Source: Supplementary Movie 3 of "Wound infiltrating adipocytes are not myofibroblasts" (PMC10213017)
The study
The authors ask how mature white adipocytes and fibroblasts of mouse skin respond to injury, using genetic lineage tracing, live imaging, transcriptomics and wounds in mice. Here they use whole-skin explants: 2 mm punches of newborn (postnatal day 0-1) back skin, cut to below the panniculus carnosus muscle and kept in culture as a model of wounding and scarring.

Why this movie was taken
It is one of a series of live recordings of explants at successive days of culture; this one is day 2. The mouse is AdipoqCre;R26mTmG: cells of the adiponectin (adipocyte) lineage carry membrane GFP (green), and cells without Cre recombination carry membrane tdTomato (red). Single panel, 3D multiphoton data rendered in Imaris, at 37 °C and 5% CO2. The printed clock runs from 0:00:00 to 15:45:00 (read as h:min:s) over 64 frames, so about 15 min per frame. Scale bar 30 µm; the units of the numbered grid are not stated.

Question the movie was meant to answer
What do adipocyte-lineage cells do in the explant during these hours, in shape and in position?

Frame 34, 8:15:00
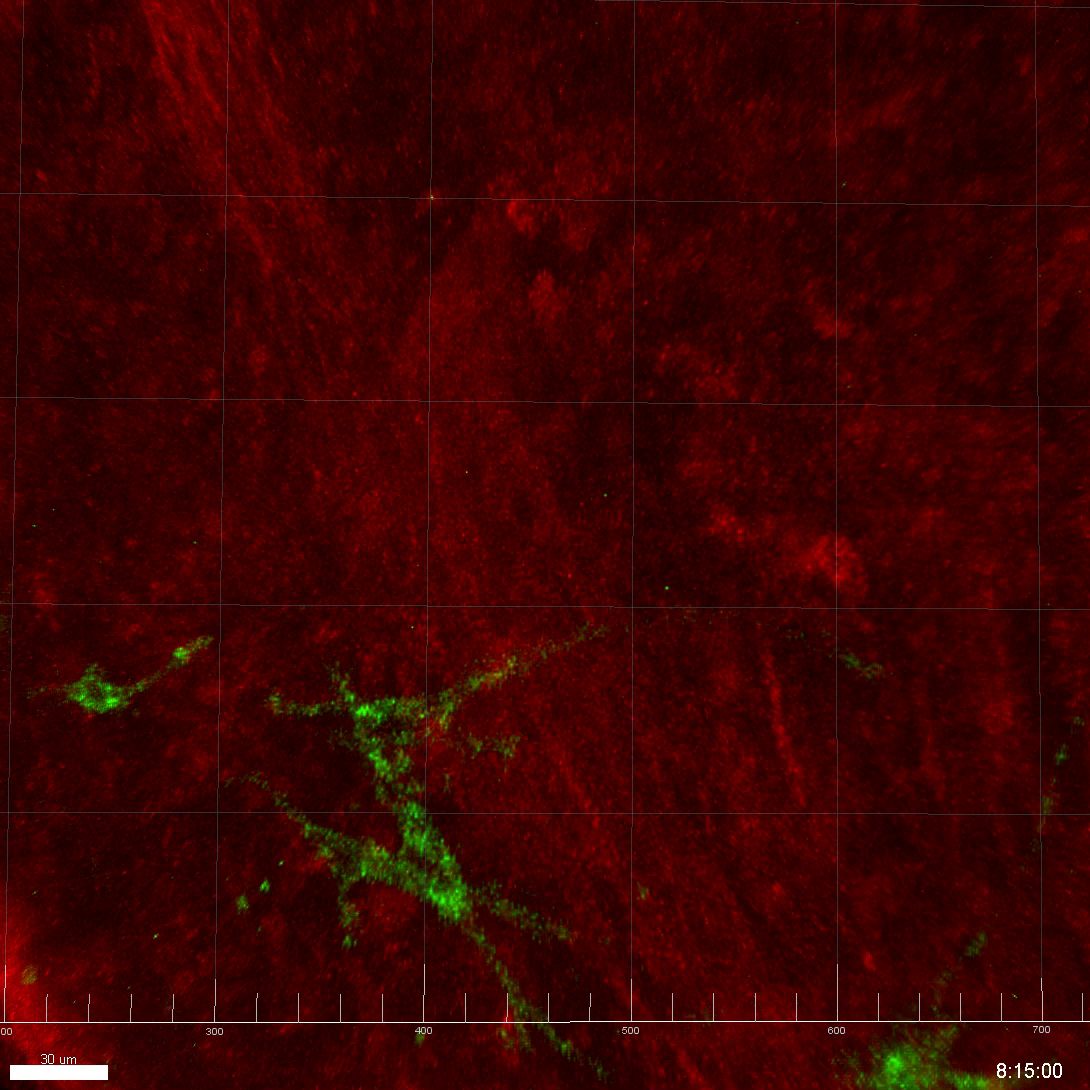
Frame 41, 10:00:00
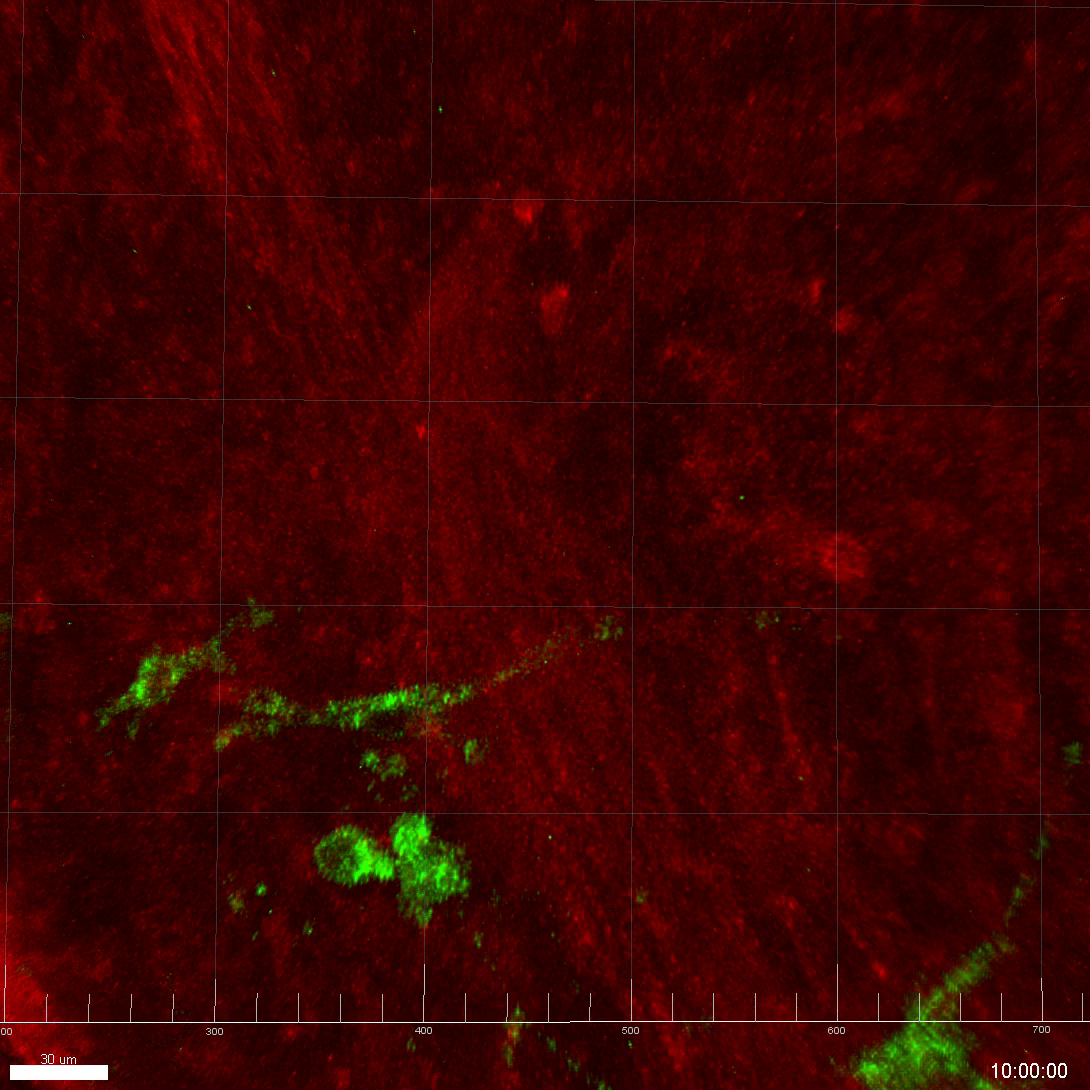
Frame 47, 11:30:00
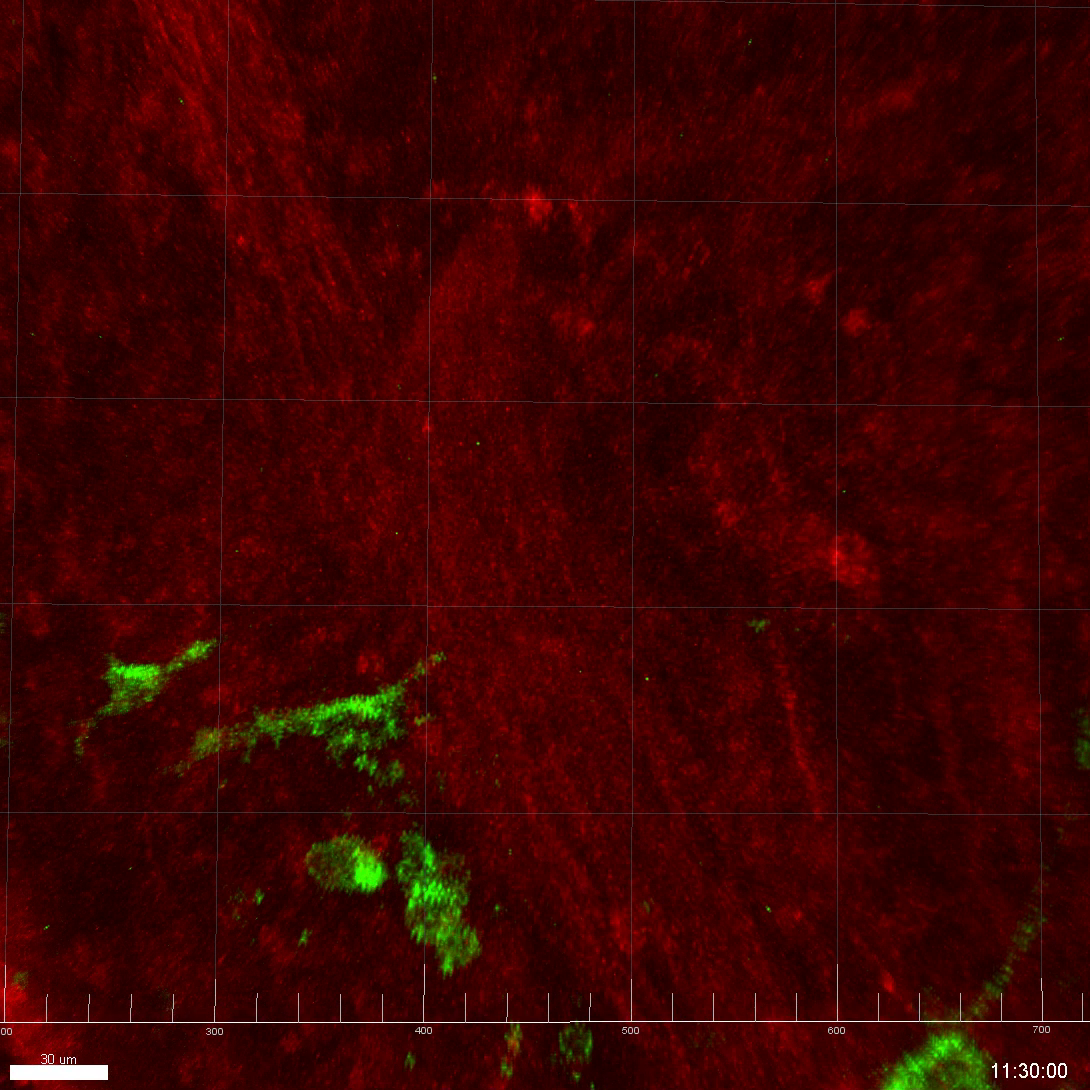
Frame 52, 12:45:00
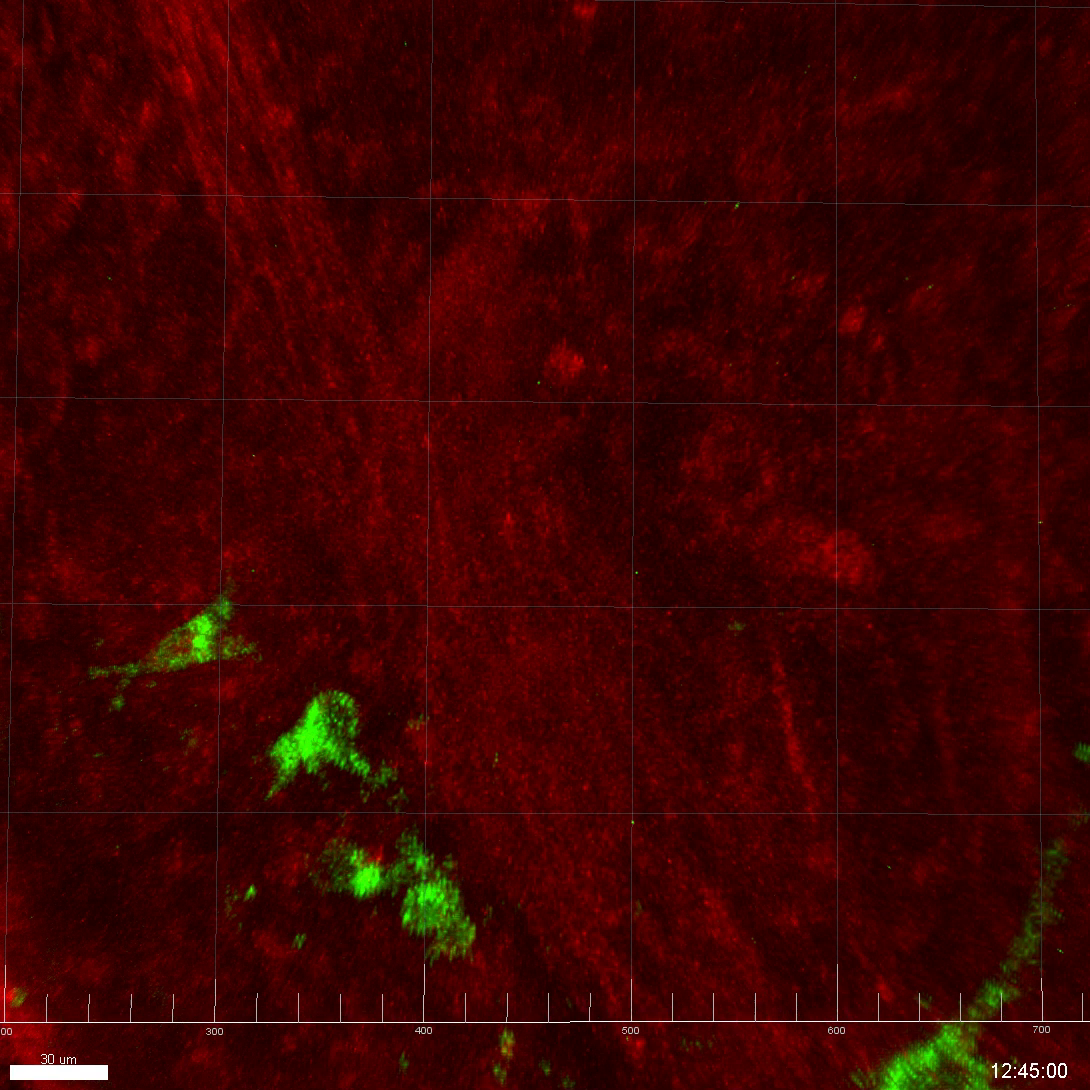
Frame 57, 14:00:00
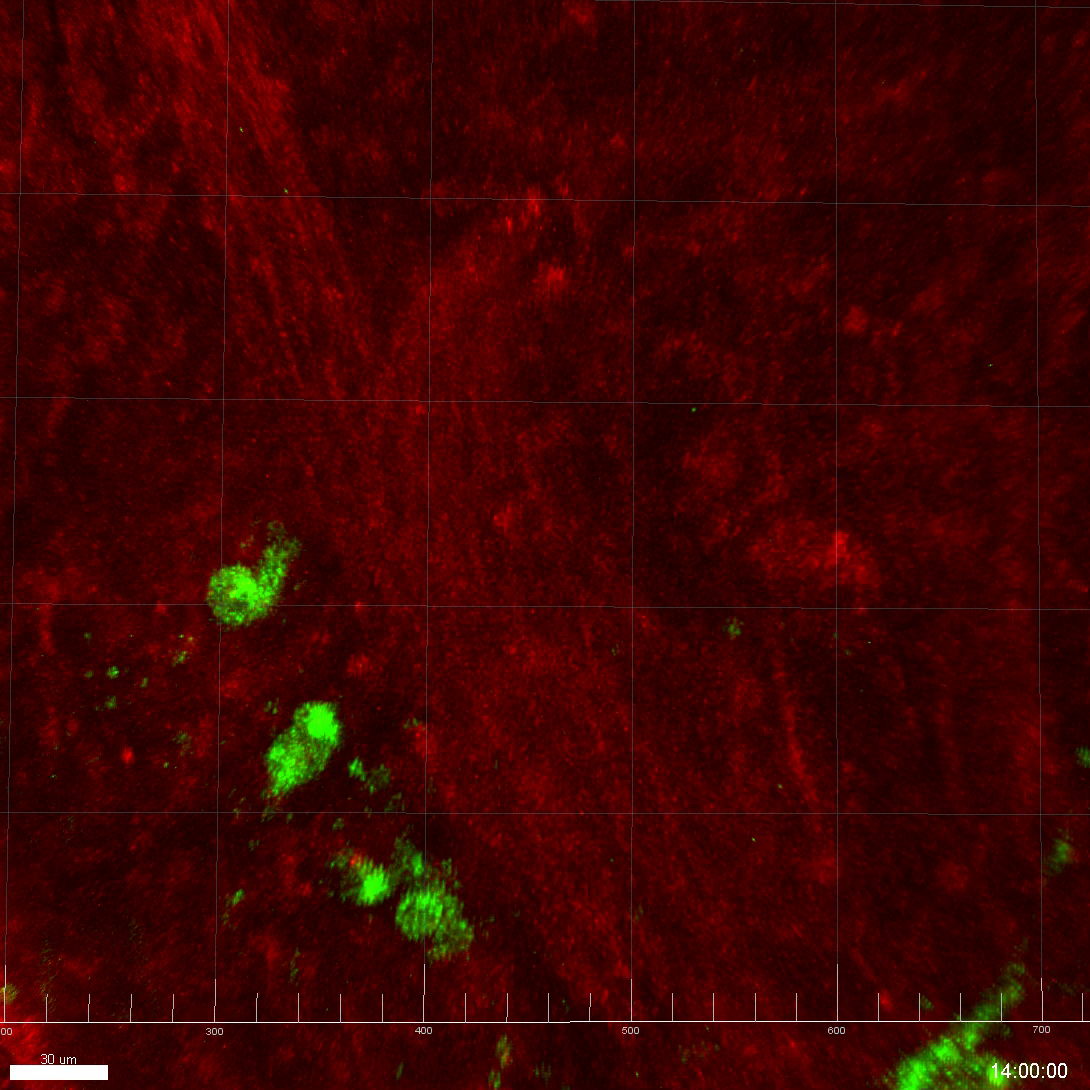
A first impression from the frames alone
Rounding passes from cell to neighbouring cell in spatial order, like a slow wave. Seen: the pair rounds at about 9:00-9:30, the next cell (roughly 45 µm away) collapses at about 12:15, and the next (roughly 50 µm further) rounds at about 13:30. The far-edge cell, well over 100 µm away, does not round. The order in time matches the order in space, with an apparent speed of some 15-40 µm per hour. Inference: a diffusing or relayed signal, a spreading loss of matrix tension, or a spreading death cue would give this, and uniform culture failure would not easily do so. With only three steps, the order could be chance. The laser dose is shared by the whole field, so imaging stress alone would need cells of differing sensitivity.

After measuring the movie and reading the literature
Skin fat-lineage cells round up one after another
In this one skin explant a touching pair of fat-lineage cells, then a third cell, then a fourth pull in their arms and round up over about five hours, but three steps in one movie, an earlier reversible contraction of the last cell and a distant cell that changes early do not support rounding that spreads from cell to cell.

No test available here can establish a wave: three timed units in one movie can line up by chance one time in three, and an order test on the day-1 movie found too few events to run. What follows is what can be seen.

In a day-2 mouse skin explant, GFP-marked adipocyte-lineage cells crawl with long arms. The late sequence the first reader described is real. A touching pair withdraws its arms at 8:45-9:45. The two-armed neighbour shortens from about 10:30 and collapses at 12:15. The isolated cell becomes a ball at 13:00-13:30. So 4 of 4 well-framed cells end compact. Steps are 45 and 53 µm by the scale bar. No splice or intensity step explains it.

Three things count against a wave. The last cell had already contracted at 7:00-8:30, before the pair, and then stretched out again, although that contraction was smaller and one arm remained. The two steps give about 15 and 42 µm/h, so there is no single speed. And the far-edge cell is not a clean negative: its cropped body widens from about 16 to 30 µm at 8:30-10:30, as the pair rounds about 178 µm away, though it had been widening since 4 h and keeps an arm to the end.

One observation counts for a local cue. On day 1, four touching cells compact over several hours, flanking cells first; yet nearby cells stay spindle-shaped. On day 3, round and elongated cells lie together and change both ways. These were judged by eye; the remaining three movies were not scored.

The best reading is that each cell rounds on its own schedule. Shared culture or laser stress is a serious alternative, since all well-framed cells end round and the pair breaks into lobes without recovering. Death, signal and tension are all untested: no reporter is present. One larger tissue shift near the pair at frames 49-52 is unexplained.

The source paper already cites this movie for back-and-forth rounding, shows a day-2 cell that rounds and re-extends, and catalogues the shapes in Supplementary Fig. 2 without timing. It finds day-4 movement individual. The nearest propagating process I read, ferroptotic waves, travels at about 330 µm/h over millimetres; proposed apoptotic spread in hair follicles is epithelial. All that is left as new is an order of three events, which is not established.

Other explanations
1. Shared imaging or culture stress, cells failing at different times (about 27%). For: 4 of 4 well-framed cells round in the last 7 h; pair breaks into lobes, debris stays, one lobe moves away at frames 63-64; medium given as DMEM/F-12. Against: edge cell keeps its arm; the paper shows a day-2 cell round at 10.15 and elongated at 12.00. No low-dose control exists, so untested. Stress need not be simultaneous.
2. Relayed or diffusing signal, contact or death cue (about 8%). For: order in 3 units; Movie 2 cluster of four. Against: chance 1/3, earlier compaction of the last cell, unequal speeds, early change in the distant edge cell.
3. Spreading loss of matrix tension (about 2%). For: at frames 49-52 the pair window moved (-6,9) px, more than other windows, as the two-armed cell collapsed; at frames 61-64 it moved (-3,6). Against: otherwise displacement near the cells was a few pixels and resembled other times and places; a synthetic 3,-2 px shift was recovered. Shifts below about 1 µm or in depth would be missed.
4. Focus, splice or rendering artefact (about 1%). Against: arms retract stepwise while nearby red structure persists.

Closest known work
Nearest: PMC10213017 (source, opened): same movie, reversible rounding reported; left as new is only the order of three events, which is not established. PMC11639682 (opened): ferroptosis trigger waves; death passed between cells at a constant 5.5 µm/min (about 330 µm/h) over at least 5 mm, against 15-42 µm/h over two intervals here. PMC10588663 (opened): hair follicle data and model in which apoptotic cells induce apoptosis in neighbours; propagation in skin, but epithelial regression. Abstract only: PMC11308913 (apoptosis-induced ERK waves, MCF10A epithelium), PMC7648088 (collective fascia fibroblast swarming in skin-fascia explants), PMC6113741 (motile Drosophila fat body cells at wounds). No report of ordered rounding of adipocyte-lineage cells was found in 7 searches of the open literature.

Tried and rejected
Automated tracking of Movie 2 for rounding events with a distance-versus-time permutation test: only 4 round events, the test did not run, its silence is not evidence. Red-channel displacement for a tension wave: first script failed; second ran with a positive control, no travelling recoil seen, one larger shift near the pair at frames 49-52. Edge-cell shape series in a check discarded (cropped body, segmentation jumps); replaced by visible body width, still limited by cropping. The pair and two-armed regions touch before frame 37, so earlier shape values were not used.

